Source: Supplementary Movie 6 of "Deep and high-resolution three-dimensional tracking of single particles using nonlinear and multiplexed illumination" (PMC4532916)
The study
The authors build a two-photon microscope that follows a single fluorescent particle in 3D by steering four laser foci to stay on it, and test it on EGF receptor (EGFR) complexes in live A431 human skin cancer cells, as monolayers and spheroids.

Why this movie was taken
It is an example track from 90 µm deep in an untreated A431 spheroid. EGFR is labelled with a 40 nm fluorescent bead through an anti-EGFR antibody (the caption says "EGF molecule"). The movie is a computer rendering, not raw fluorescence. Red surface: outer plasma membrane of the spheroid (membrane stain); blue surfaces: nuclei. These come from a ±5 µm slice, 51 × 51 µm; the paper says such images are taken before tracking, so the surfaces are not live. The rainbow line is the particle's path, coloured by time (blue is the beginning in the companion movies). The view differs between a wide and a close-up frame. Tracking lasted 600 s; playback is 25 times. No clock or scale bar is seen in the supplied frames.

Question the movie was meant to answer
How does the labelled receptor move over time, and where does it go relative to the membrane and nuclei?

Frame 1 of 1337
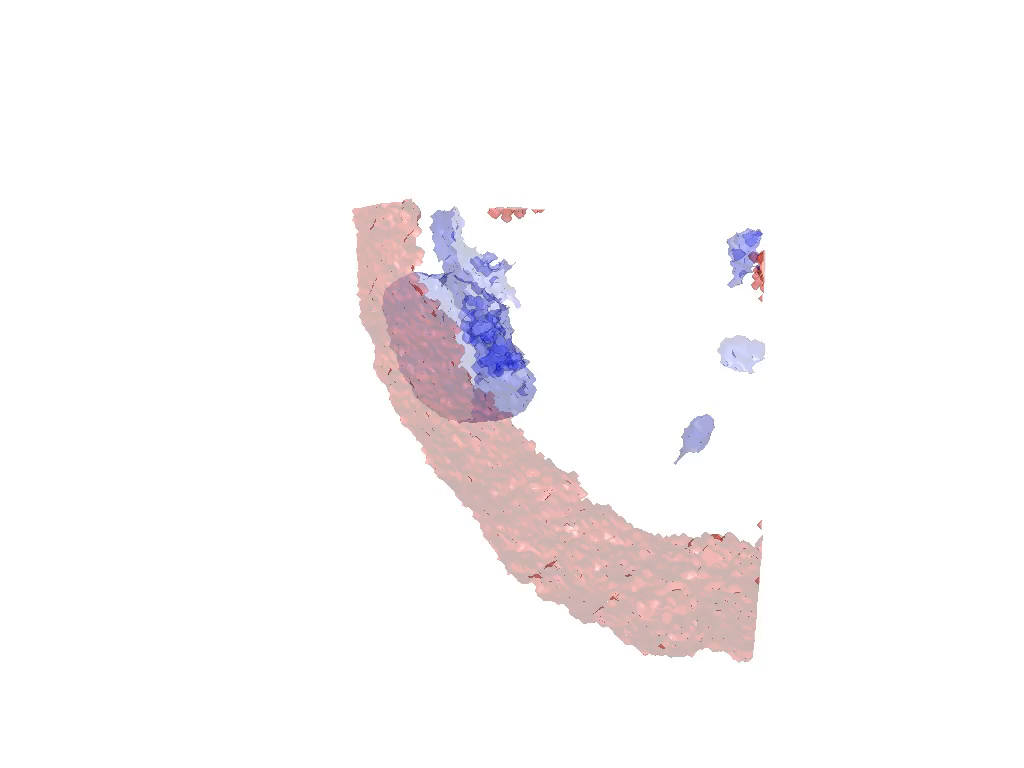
The system is the outer layer of a spheroid of A431 cells, a carcinoma line known to carry unusually many EGF receptors. EGFR is a transmembrane tyrosine kinase: it diffuses in the plasma membrane, slowed by cortical actin and neighbouring proteins. When activated or crosslinked, it can be gathered into endocytic pits, internalised, and carried in endosomes along microtubules, often toward the nucleus. The experiment follows one bead-tagged receptor complex for 600 s to ask which of these behaviours it shows inside tissue-like culture. The bead reports its own position, not receptor signalling, and an antibody-coated bead might hold several receptors.

At the start, the spheroid's outer membrane forms a continuous curved boundary, and one large nucleus lies close against its inner side, so a peripheral cell has little cytoplasm between nucleus and surface there. Smaller nuclear pieces lie deeper, probably nuclei clipped by the slice or incompletely stained. The apparently empty interior should be packed with cells, but only a few fragments of membrane stain appear beside the deeper nuclei, so nearly all cell borders are missing from the map. No receptor path can be made out yet, so the receptor's starting compartment, surface or cytoplasm, is still unknown. Because the surfaces were imaged beforehand, they serve as a fixed map and cannot show cell movement.

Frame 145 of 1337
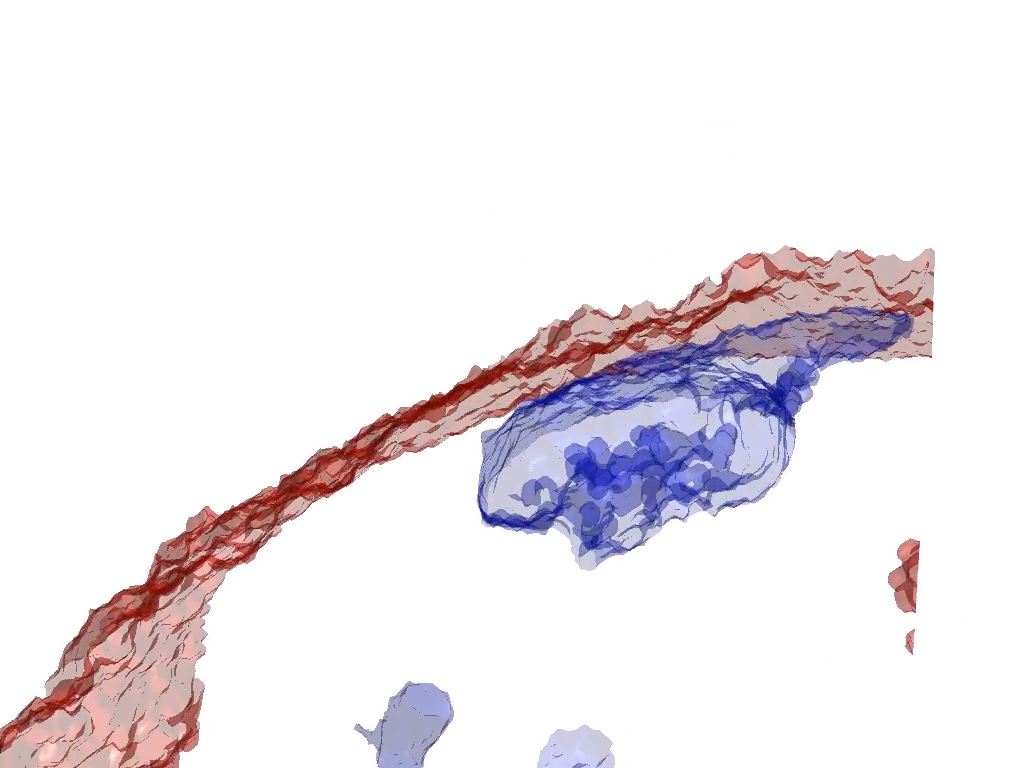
The cells have not visibly changed: the view turns and closes in on the same pre-recorded surfaces, and no receptor path has appeared, so the receptor's starting compartment remains unknown.

Seen nearly edge-on, the peripheral nucleus is elongated parallel to the spheroid's outer membrane, with a narrow strip of cytoplasm between them. This refines the first note: much of the nucleus's apparent contact with the membrane was overlap along the line of sight. A second, thinner nuclear piece continues along the boundary, perhaps part of a neighbouring cell's nucleus. Outer spheroid cells are often flattened along the surface, probably by cortical tension and adhesion to neighbours, which would fit this alignment.

For EGFR, the layout means that a receptor internalised here could come near the nucleus after only a short inward trip. Being near it would therefore not by itself show directed transport. The nucleus's ragged inner face probably reflects uneven staining or surface reconstruction rather than nuclear breakdown.

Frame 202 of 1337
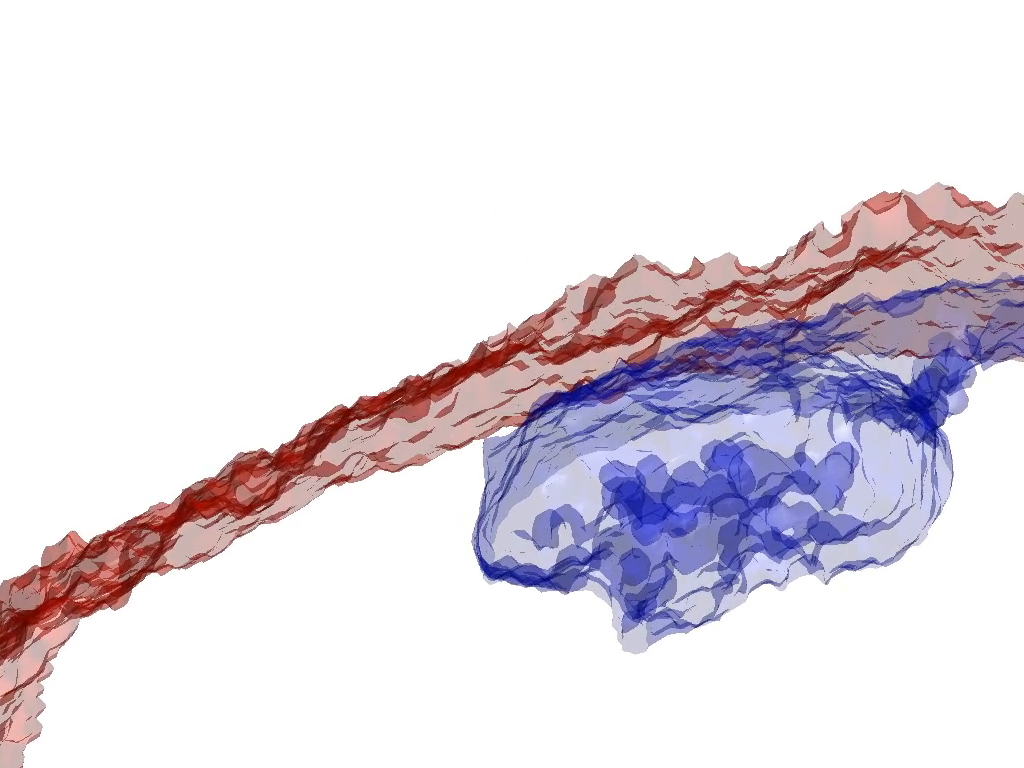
The cells have not visibly changed and no receptor path has appeared. The view only moves closer to the peripheral nucleus, so the receptor's starting compartment remains unknown.

The closer view shows that the nucleus encloses many rounded internal surfaces. Nuclear dyes that bind DNA stain dense chromatin strongly and nucleoli weakly, so these surfaces probably outline staining differences inside the nucleus, although patchy dye penetration or noisy surface-finding could produce them too. The thinner piece along the boundary meets the main nucleus at a narrow, beaded junction. It could be a lobe of the same nucleus, since carcinoma nuclei are often irregular, or a neighbour's nucleus merged by the reconstruction.

The nucleus's outer face overlaps the membrane in this oblique view, but only along the line of sight: during the turn that came before, an unstained gap separated the two, so the narrow strip of cytoplasm between them still stands. The membrane's broad band shows its extent through the slice, not its thickness.

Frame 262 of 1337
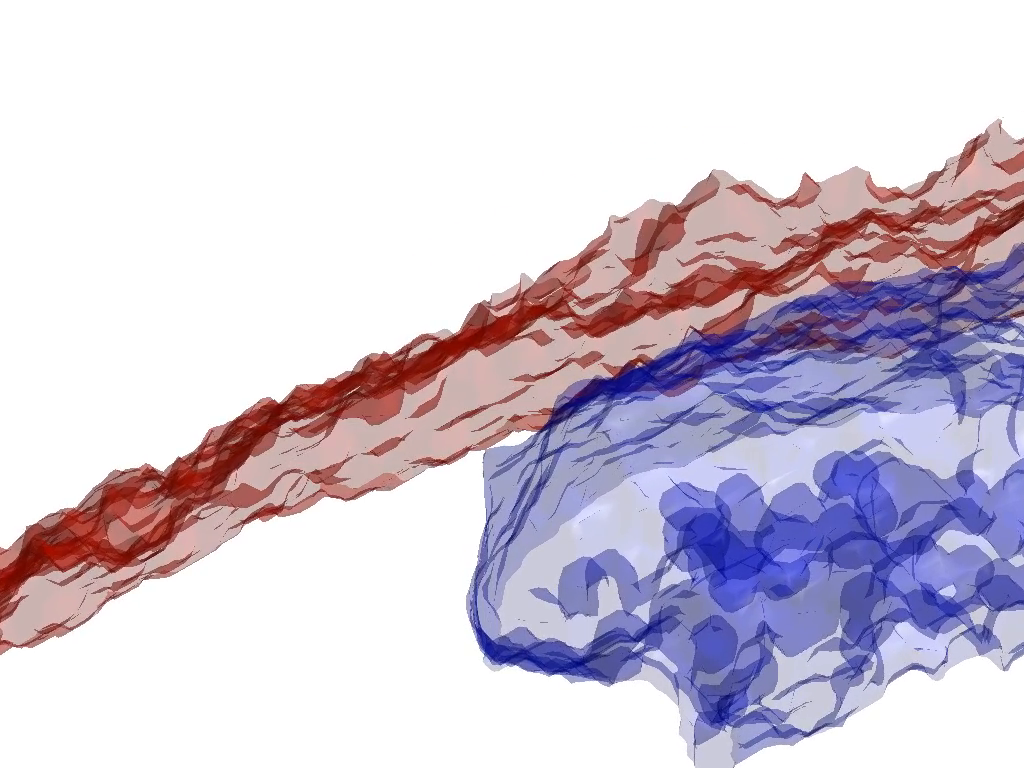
The cells show no change and no receptor path has appeared, so nothing can yet be said about EGFR motion. The same stored surfaces only enlarge, and the rounded bodies inside the nucleus keep their arrangement, which means their growth on view is not chromatin rearranging or the nucleus swelling.

The view is closing in on the end of the peripheral nucleus, where it meets the inner side of the spheroid's outer membrane. This may be where the receptor was tracked. Any cytoplasm there would probably contain cortical actin just under the membrane and microtubules deeper in, so a receptor could be confined at the surface or carried in an endosome within a few micrometres. The path's shape and speed will be needed to tell these apart.

The membrane's jagged crest could reflect ruffles or microvilli, which A431 cells are known to carry, but it more likely comes from noise where the slice ends.

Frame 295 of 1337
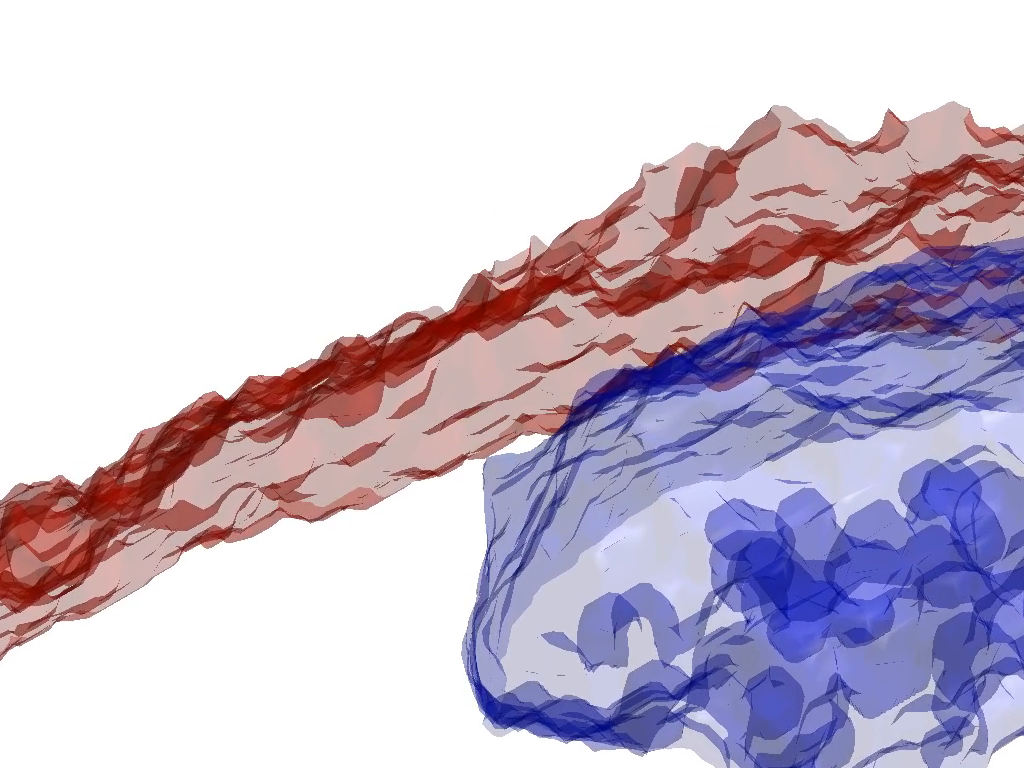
The cells show no change and EGFR still has no visible path, so its motion and compartment remain unknown. The membrane folds and the bodies inside the nucleus keep the same arrangement as the view enlarges, as expected of stored surfaces.

The enlargement holds nearly steady on the blunt end of the peripheral nucleus, beside the inner side of the spheroid's outer membrane, which strengthens the guess that the receptor was tracked near here. Beyond this end, a wedge free of both stains opens between nucleus and membrane. It is probably cytoplasm of the same cell, perhaps reaching into a neighbour, since cell borders are not drawn. Cytoplasm beside a nucleus often holds endosomes and the microtubules that carry them, so a receptor here could be at the surface or already internalised. A path hugging the membrane would favour the surface; long straight runs through the wedge would favour motor-driven transport.

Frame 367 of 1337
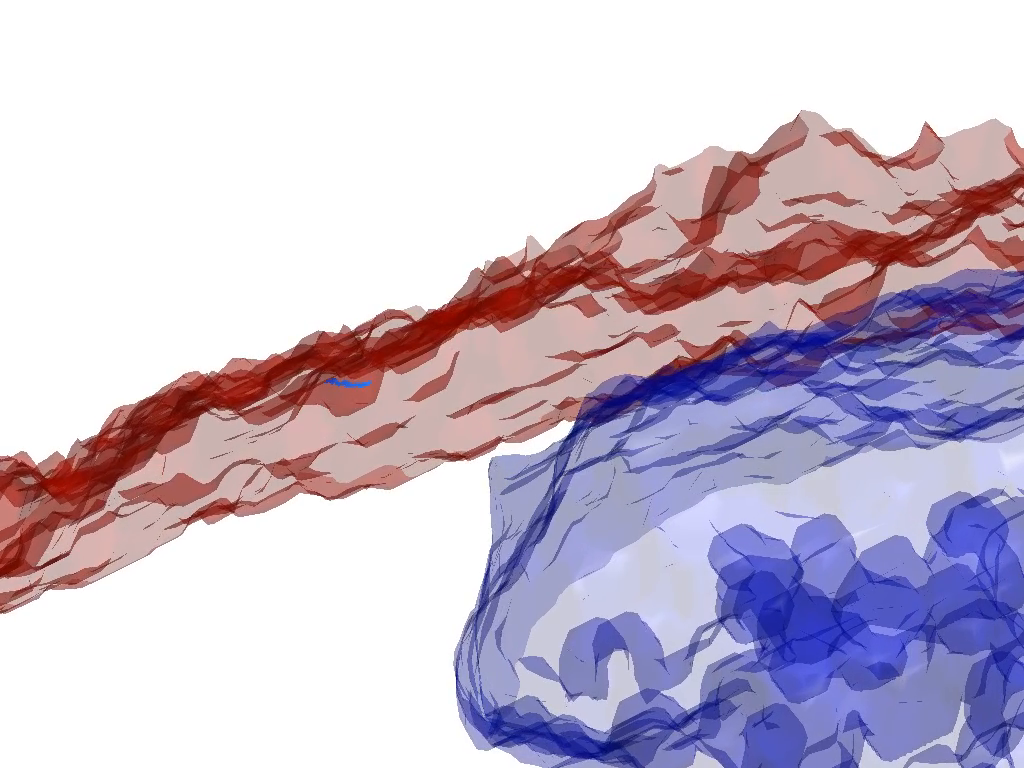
The labelled EGFR complex is now being followed, and it begins against the inner side of the spheroid's outer membrane rather than beside the nucleus, so my guess of tracking close to the nuclear end was too specific. It first jitters within a small spot, then shifts roughly along the boundary toward the nuclear side, leaving a short trail that is kinked at its start and smoother afterward.

This fits a receptor still at the plasma membrane, held for a while by cortical actin or neighbouring proteins before slipping free, or drawn along by actin flow. An endosome just under the membrane, pulled by a motor, could leave a similar trail. Because the path overlaps the membrane along the line of sight, its depth is unresolved, and slow drift of the live spheroid against the stored map could also add a steady displacement. So far the trail is too short to separate diffusion from transport.

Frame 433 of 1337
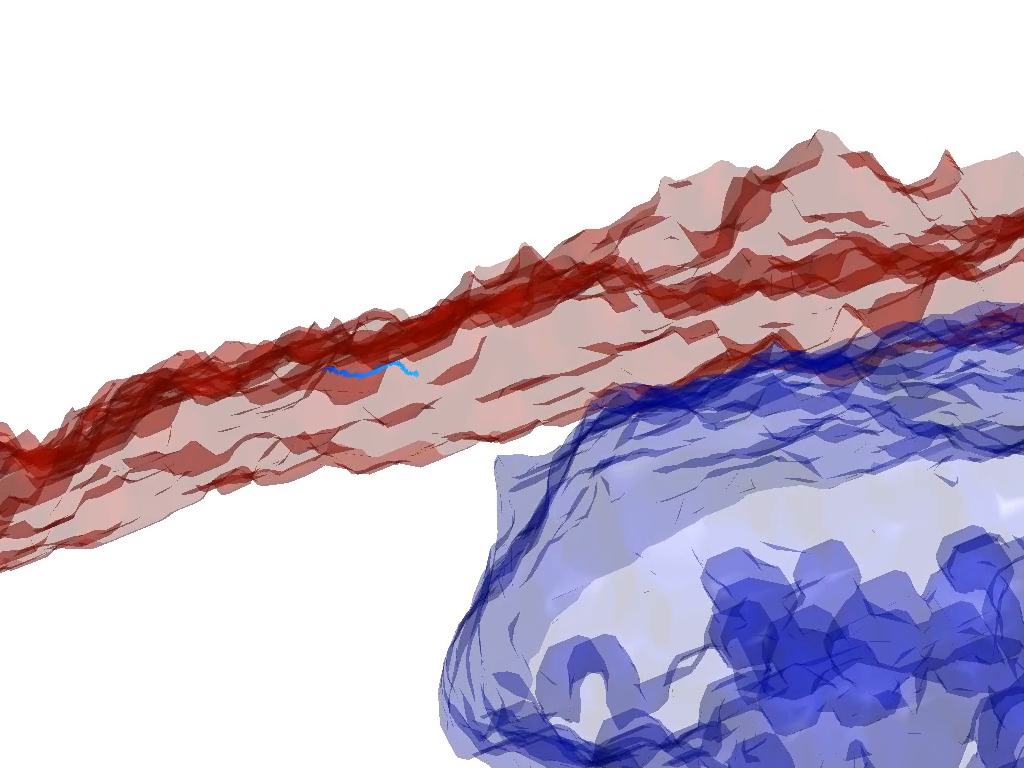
The EGFR complex keeps advancing along the inner side of the spheroid's outer membrane, toward the nuclear side, without visibly retracing its path. Its trail roughly doubles in length, first bending toward the outer edge, then turning back inward near the end. The initial local jitter has given way to fairly steady progress, so the complex seems less confined than at the start.

This persistence makes free diffusion alone less likely, though one short track can look directed by chance. The growth is gradual: if playback is near 30 frames per second, the interval lasts about a minute, which probably makes the receptor slower than typical microtubule motor runs. Slow actin-coupled movement at the membrane would fit, as would a tethered endosome just beneath it. The curve argues against perfectly uniform spheroid drift as the only cause, but drift could still contribute.

The path still overlaps the membrane, and the slightly turning view does not resolve its depth, so internalisation is not shown.

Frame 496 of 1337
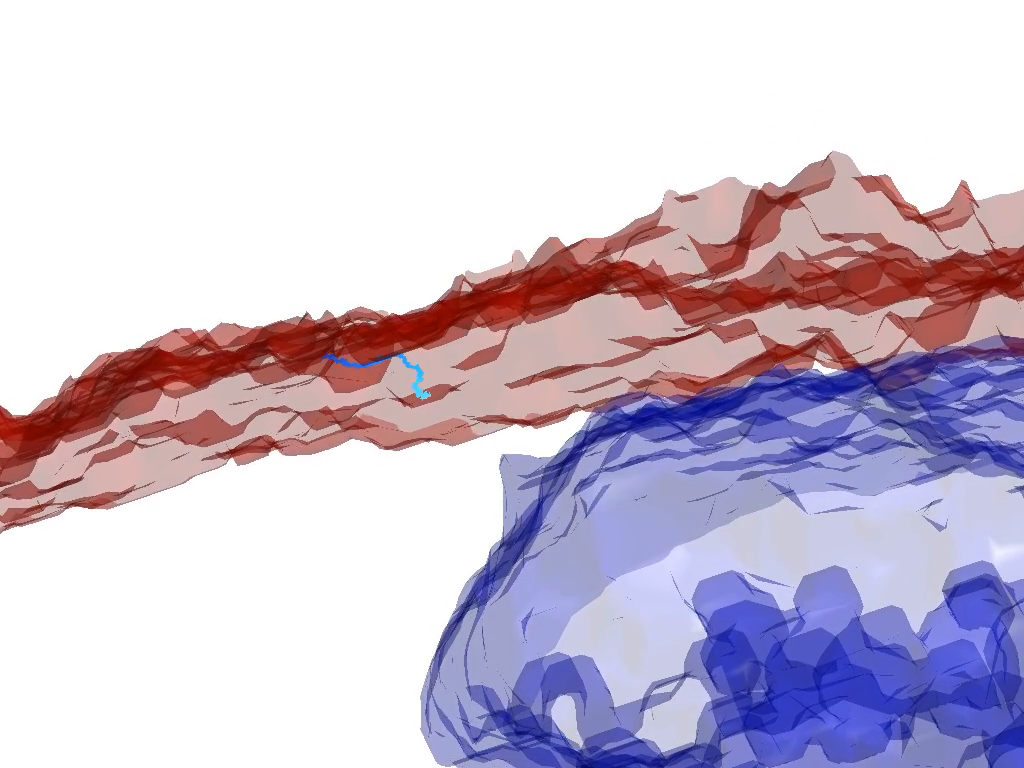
The EGFR complex stops advancing along the spheroid's boundary, turns sharply across the membrane band toward its inner edge, and then slows. The new stretch is kinked and shorter than the previous one, and it ends in a small knot where the complex jitters with little net progress. The steady run I described earlier therefore did not last.

This run-then-pause pattern weakens sustained motor transport and also steady spheroid drift, which should not swerve like this. It fits a receptor diffusing in a patchy membrane and being held for a while, perhaps by an actin corral, neighbouring proteins or a forming endocytic pit. An endosome tethered in the cortex, or switching tracks, could move the same way.

The turn is not evidence of internalisation. The band is the membrane's extent through the slice seen obliquely, so crossing it may mean gliding along the surface at a different depth. The path still overlaps the membrane and remains clear of the nucleus.

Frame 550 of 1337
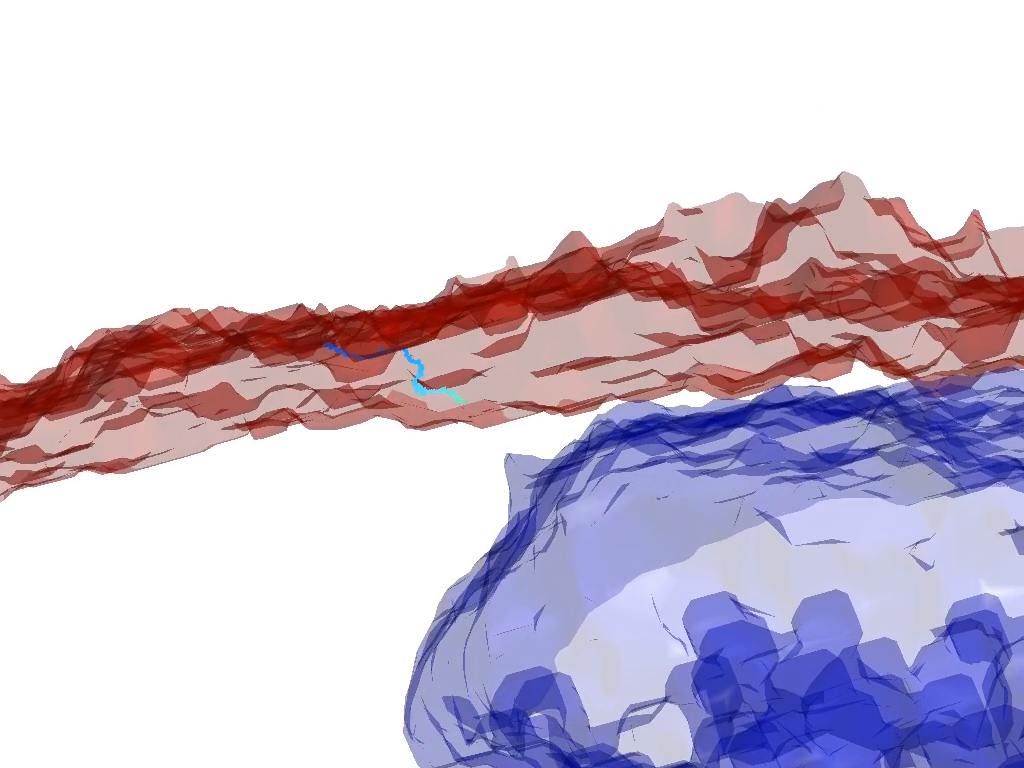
The EGFR complex escapes the spot where it had been jittering and moves on, again along the spheroid's boundary toward the nuclear side. The new stretch leaves the knot gradually, with no sudden jump, and its small kinks suggest wandering superimposed on net progress. The hold was therefore temporary, which fits a receptor slipping from one actin-bounded patch of membrane to the next, or briefly binding a neighbouring protein. It weakens the idea that the knot marked an endocytic pit on its way to internalisation, though pits can abort, and a cortical endosome that detached and moved on would look similar.

The path still lies within the membrane band as the view turns slightly, which is compatible with surface movement but does not prove it. The same turn opens a clear gap between part of the nucleus and the membrane, so there is probably a strip of cytoplasm there, as I first proposed. The complex has not visibly entered it.

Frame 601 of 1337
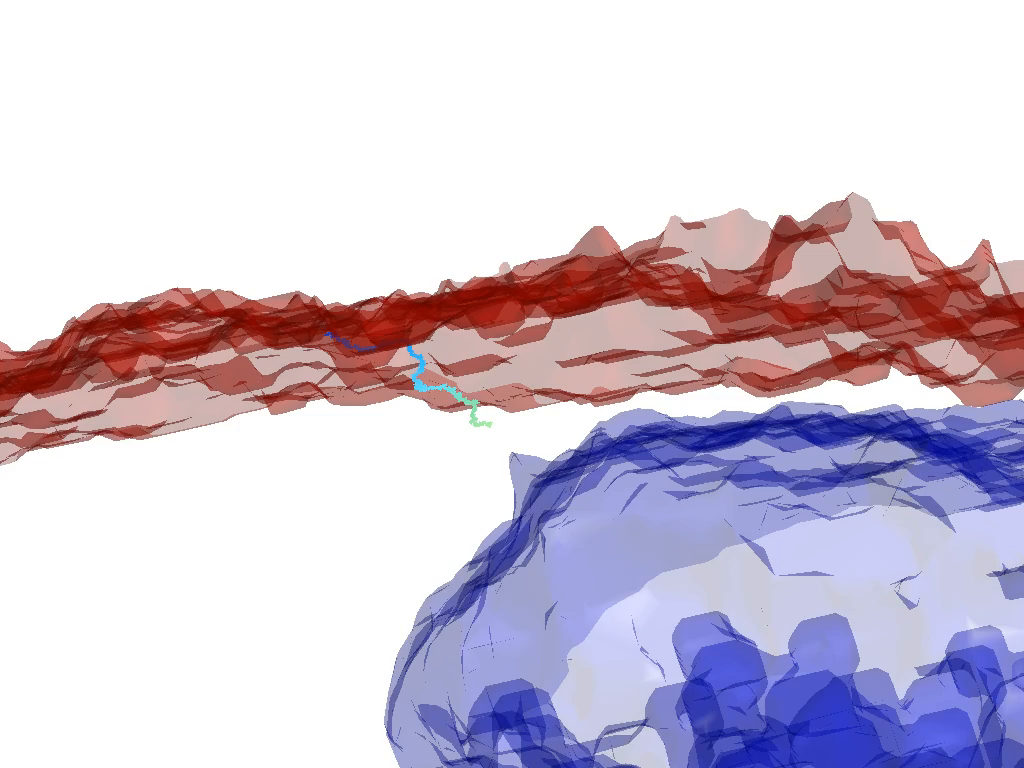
The EGFR complex keeps moving toward the nucleus, and its path now emerges past the inner edge of the spheroid's membrane into the unstained gap, probably cytoplasm, beside the nucleus. It first continues obliquely along the boundary, then turns sharply inward, and finally makes a short sidestep parallel to the boundary, still clear of the nucleus.

This is the first sign that the complex may have left the surface, so I may have discounted internalisation too readily after the pause. Endocytosis followed by movement of a small endosome through the cortical actin would fit the kinked, gradual path. Sustained motor transport would more likely give a longer, straighter run.

The evidence is still incomplete: the edge crossed may only be where the rendered slice ends, so a receptor gliding along the membrane in depth could look the same. Inward folds or cell-cell membranes missing from the rendering, or drift against the stored map, could also explain it.

